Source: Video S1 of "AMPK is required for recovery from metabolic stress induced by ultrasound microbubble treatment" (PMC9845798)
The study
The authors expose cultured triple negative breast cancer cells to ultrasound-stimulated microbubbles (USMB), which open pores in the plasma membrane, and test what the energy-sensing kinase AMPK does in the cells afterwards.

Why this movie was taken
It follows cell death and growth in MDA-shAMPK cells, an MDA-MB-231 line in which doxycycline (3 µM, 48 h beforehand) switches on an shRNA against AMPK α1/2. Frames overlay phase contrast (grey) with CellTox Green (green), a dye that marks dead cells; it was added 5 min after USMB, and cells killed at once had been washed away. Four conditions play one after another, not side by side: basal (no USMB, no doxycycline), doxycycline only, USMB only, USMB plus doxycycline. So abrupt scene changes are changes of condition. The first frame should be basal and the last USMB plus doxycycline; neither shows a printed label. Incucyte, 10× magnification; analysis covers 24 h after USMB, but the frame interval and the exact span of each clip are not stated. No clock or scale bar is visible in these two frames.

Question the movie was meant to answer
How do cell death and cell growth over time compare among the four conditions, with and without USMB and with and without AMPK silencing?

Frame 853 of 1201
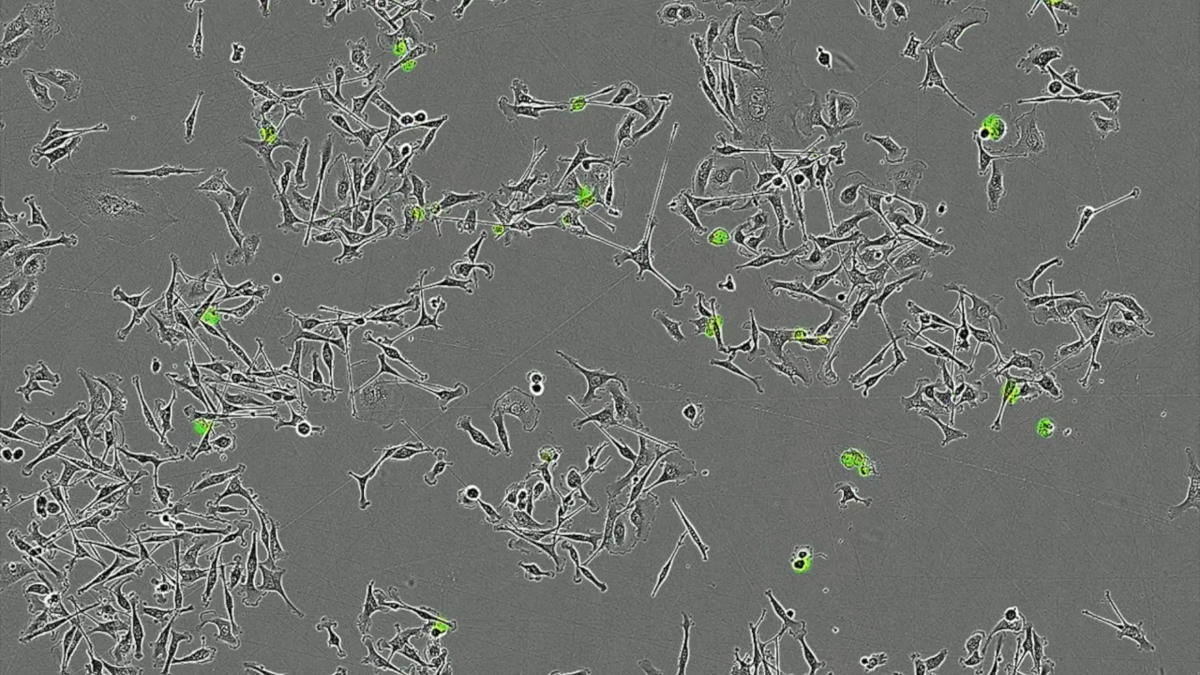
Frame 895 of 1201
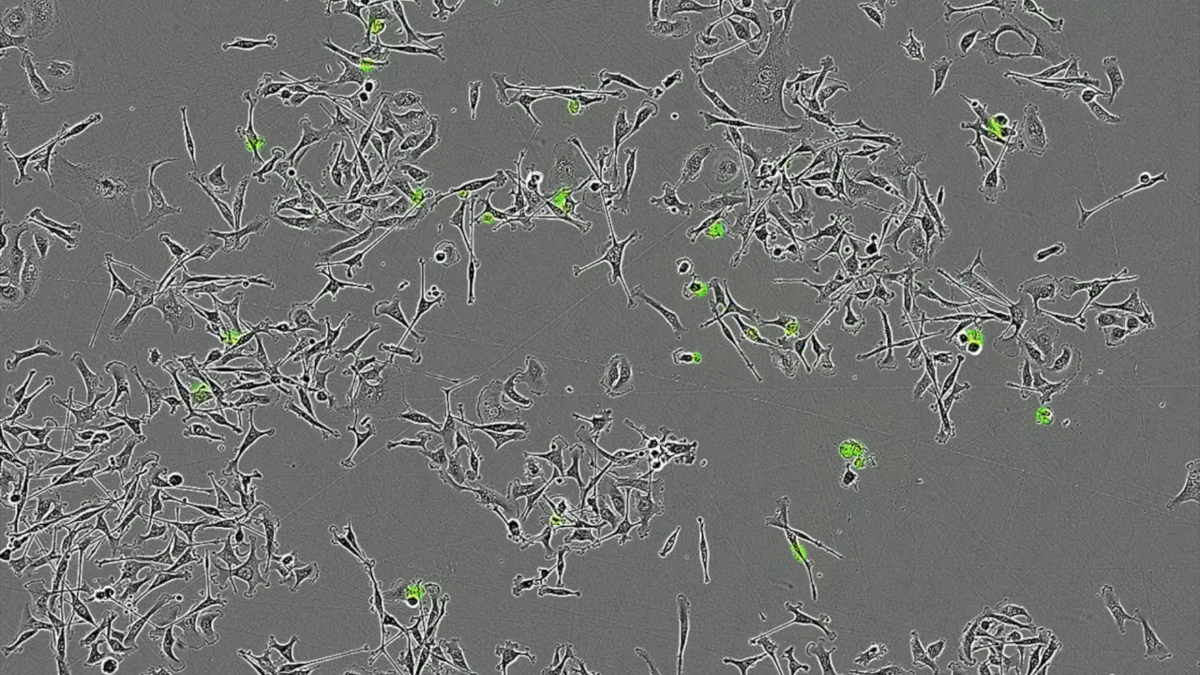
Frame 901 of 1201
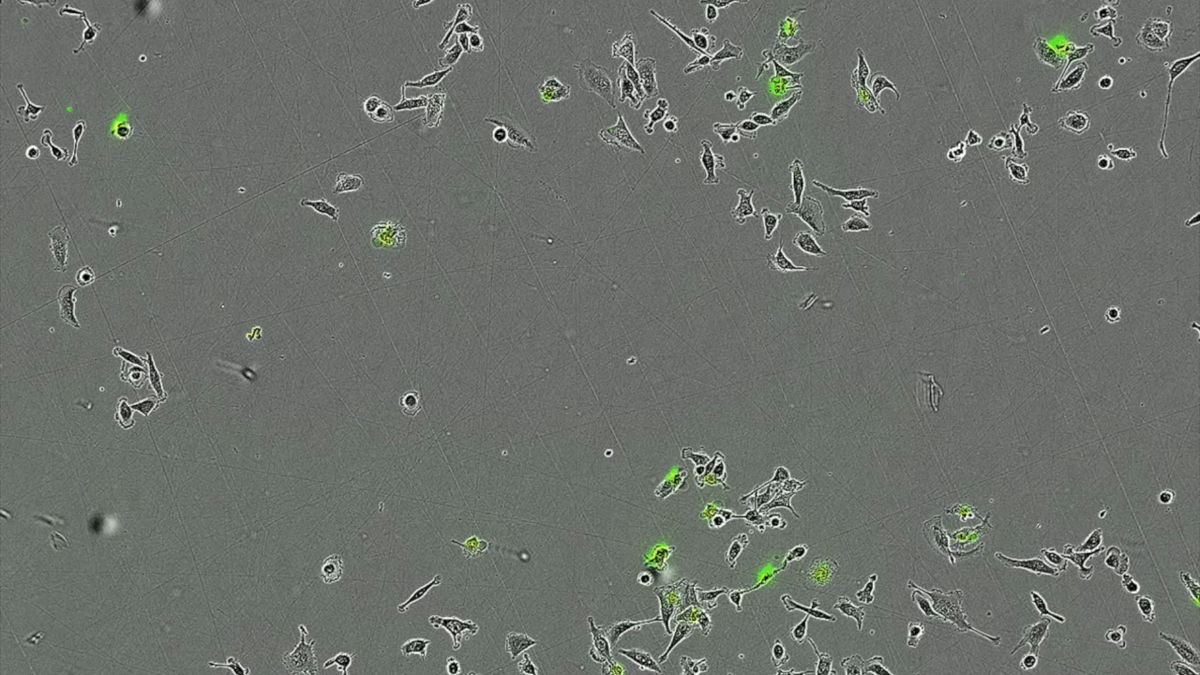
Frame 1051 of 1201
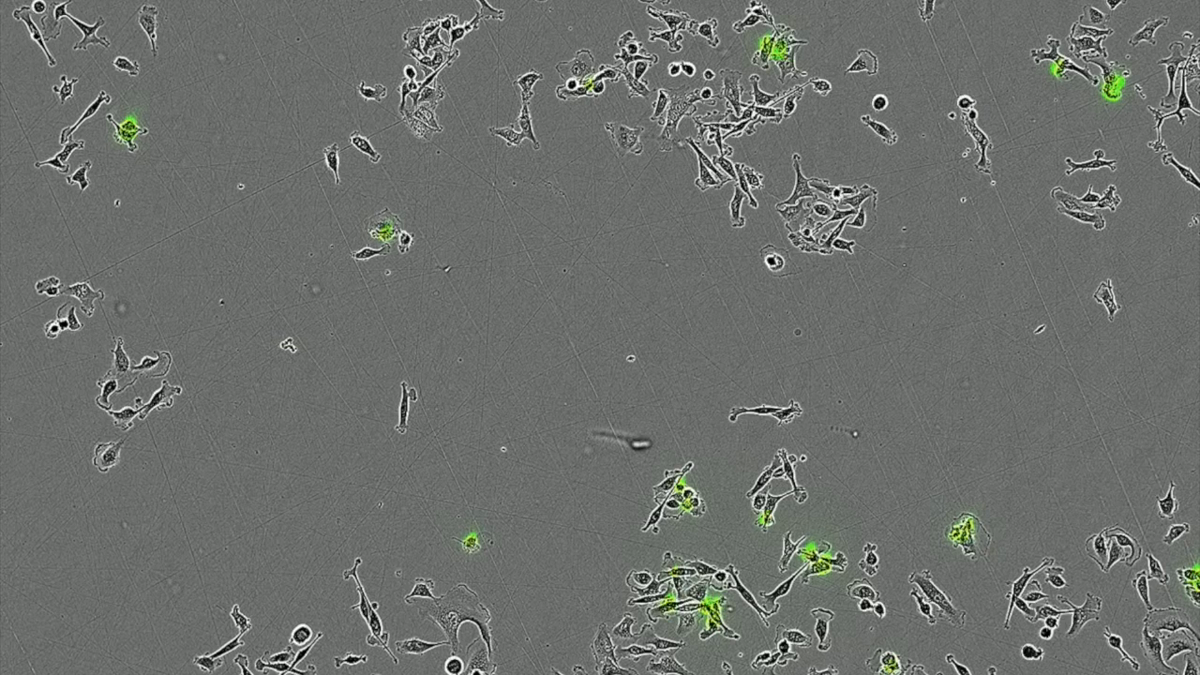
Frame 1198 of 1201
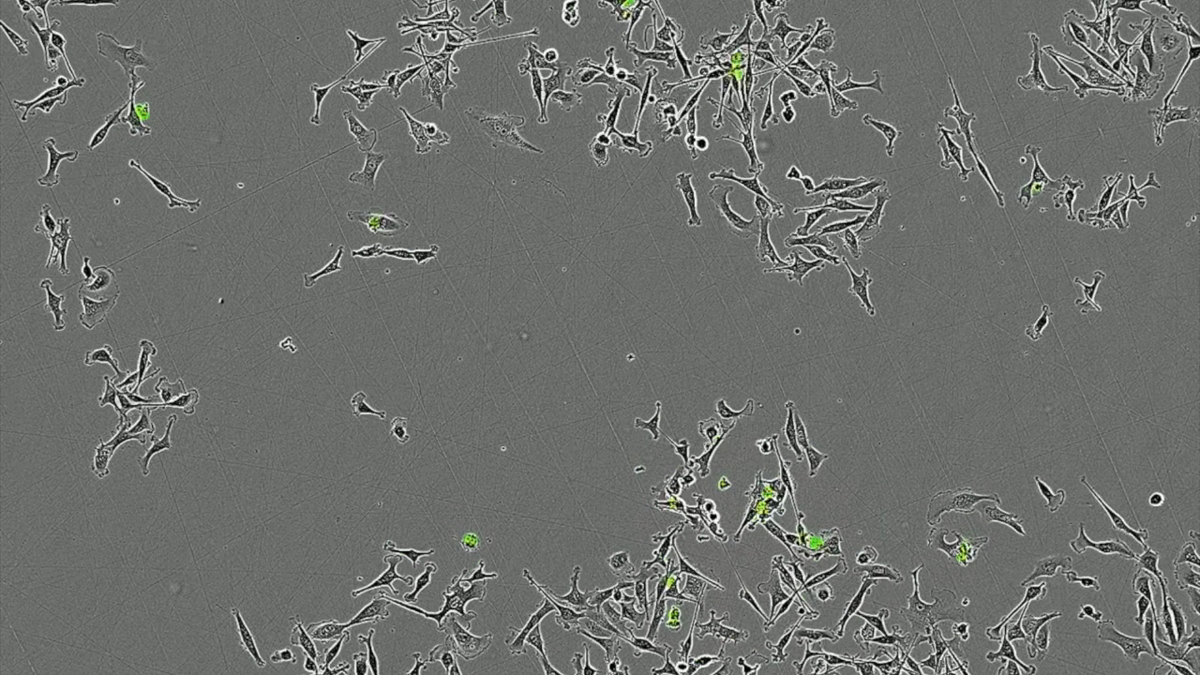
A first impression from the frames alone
Two-spotted corpse captured by a living cell, or a living binucleate cell with stained nuclei. Seen: at the start two stained spots lie within one outline, with an unstained crescent cell curved round it. By 992-1027 a reshaping lamella surrounds the stain, and a separate stained body just above has been drawn in. By 1163-1198 a flat or branched unstained body lies beside a smaller, dimmer stain. Inference: a living cell seizes and compacts corpses for most of a clip. The alternative is worth excluding: a binucleate cell that resealed late, after the dye was added at 5 min, and kept stained nuclei. That would make CellTox positivity an imperfect death mark after poration.

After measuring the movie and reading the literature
Living cancer cell gathers corpses, then divides
In one recorded case, a surviving breast cancer cell moved onto a dead neighbour, drew in a second dead body, moved about with both for hours, and then divided into two unstained daughters, one of which kept the dead material.

What cannot be decided comes first: at 10x, without a membrane label, z-stack or second dye, the movie does not show whether the dead material is inside or stuck to the living cell, nor why it is held.

The first reader offered two readings of a two-spotted stained body after ultrasound and doxycycline: a corpse seized by a neighbour, or a living binucleate cell with stained nuclei. For this object the corpse reading wins, and the story goes further. In 73 distinct captures, about 20 min apart if the clip spans 24 h, an unstained crescent cell moves onto the body by 928 and a second stained body joins it by 979. The clump then moves with an unstained, ruffling cell: a centroid path of 168 px after merging, against 5 px for an untouched corpse in the same field. At 1084-1087 the carrier rounds up unstained; two rounded bodies follow and respread as two unstained daughters. One leaves clean; the other keeps the clump. This is one carrier followed through one division.

A cell that rounds unstained and gives unstained daughters is not a survivor with dyed nuclei. The reading has one weak link: the crescent cell is hidden for about 13 captures.

The rival remains alive elsewhere. Near (385,237) no separate living cell is resolved at the start, yet a lamella and then an unstained cell half appear, and the clip ends with a motile cell bearing stain at one end. A hidden living neighbour, a partly stained survivor or a later visitor could each explain it.

Full engulfment is not supported: the clump bulges at the daughter's edge. My pixel test for stain outside cells did not back that up (0.00), but it also missed a visible case. Dimming is no evidence of digestion, because untouched or mostly stationary corpses dim too (0.41 and 0.35 against 0.24).

Living cells touch or carry stained bodies at 7 of 8 inspected sites in this clip, and in the USMB-only and dox-only clips. Sites were chosen, so this is not a rate. Object counts fall in one USMB clip but not the other, so an effect on the paper's death curve is not shown.

In the passages and figures read, the source paper does not mention this. MDA-MB-231 cells are known to engulf killed siblings, and mitotic cells of other lines have been imaged holding a corpse. What is left as new is one continuous record of gathering, carrying, dividing and unequal inheritance: a new case of a known kind.

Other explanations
1. Binucleate, late-resealed survivor with stained nuclei. For: two spots in one outline at 901; a lamella that seems to come from the stained body at 934-967; and a second site in the same clip, near (385,237), where no separate living cell is resolved at 901, yet a lamella appears by 931-934, an unstained cell half by about 943-955, and a motile cell with stain at one end by 1132-1198. That site fits a living cell hidden under a corpse, or a partly stained survivor, or a visiting cell taking the load after 1027; it cannot tell them apart. Against, at the target: an unstained cell is visible before and after, stain merges with a second body, the dividing cell is unstained, one daughter has no stain. About 0.05 for the target; about 0.3 for the second site.
2. Passive sticking of debris to a crawling cell. For: peripheral clump. Against: the lamella reaches and the two bodies are drawn together. Not separable from attempted engulfment at 10x; about 0.45 as the adhesion mode, compatible with the best reading.
3. Two living cells from the start, no mitosis. Against: one rounded cell at 1084-1087, two at 1090-1096, none seen entering. About 0.08.
4. Jitter, duplicates or display artefact. Excluded by the null; below 0.02.

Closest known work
PMC9818278 (passages opened), nearest: MDA-MB-231 cells engulf heat-killed siblings, cell-in-cell rate 1.9 ± 1.4%. Same line, dead homotypic prey; differs: prey added, fixed after 4 h, no division followed.
PMC7864402 (passages opened): mitotic BEAS-2B and HEK293 cells contain necrotic cells; uptake rises to G2. Same: corpse-holding cells in mitosis. Differs: non-tumour lines, stained z-stacks, no daughter fate in the passages read.
PMC3312890 (passages opened): astrocytes gather and engulf corpses in time-lapse. Differs: cell type; those astrocytes did not migrate.
PMC7933147 (passages opened): resealed sonoporated HL-60 cells often die by 24 h; no corpse handling in the passages read.
PMC5505699 (abstract only): mitosis-driven entosis of living cells; a different process.
Left as new: only the continuous record of gathering, carrying, dividing and unequal inheritance, n = 1.

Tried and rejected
Digestion read from dimming: rejected; untouched or mostly stationary corpses also dim to 0.41 and 0.35 of peak. Early brightening as part of the event: rejected; the untouched corpse brightens about 2.8-fold too. Green outside phase structure: 0.00 for the carried pair, contrary to my surface-attachment reading, but uninformative because it gave only 0.07 at frame 688 where the eye sees green beyond the cell. First box on the untouched corpse missed it; fixed in a check. My earlier figure of about 15 h of carrying was wrong; it is about 8 h from merging to rounding and 18 h to the end. Automatic tracks mix movement with fragmentation and give no rate. Object counts fall 22 to 13 in USMB+dox but not in USMB-only (20 to 22), which speaks against merging as a general cause of falling counts. Effect of USMB or AMPK loss on carrying: not tested, one field per condition.

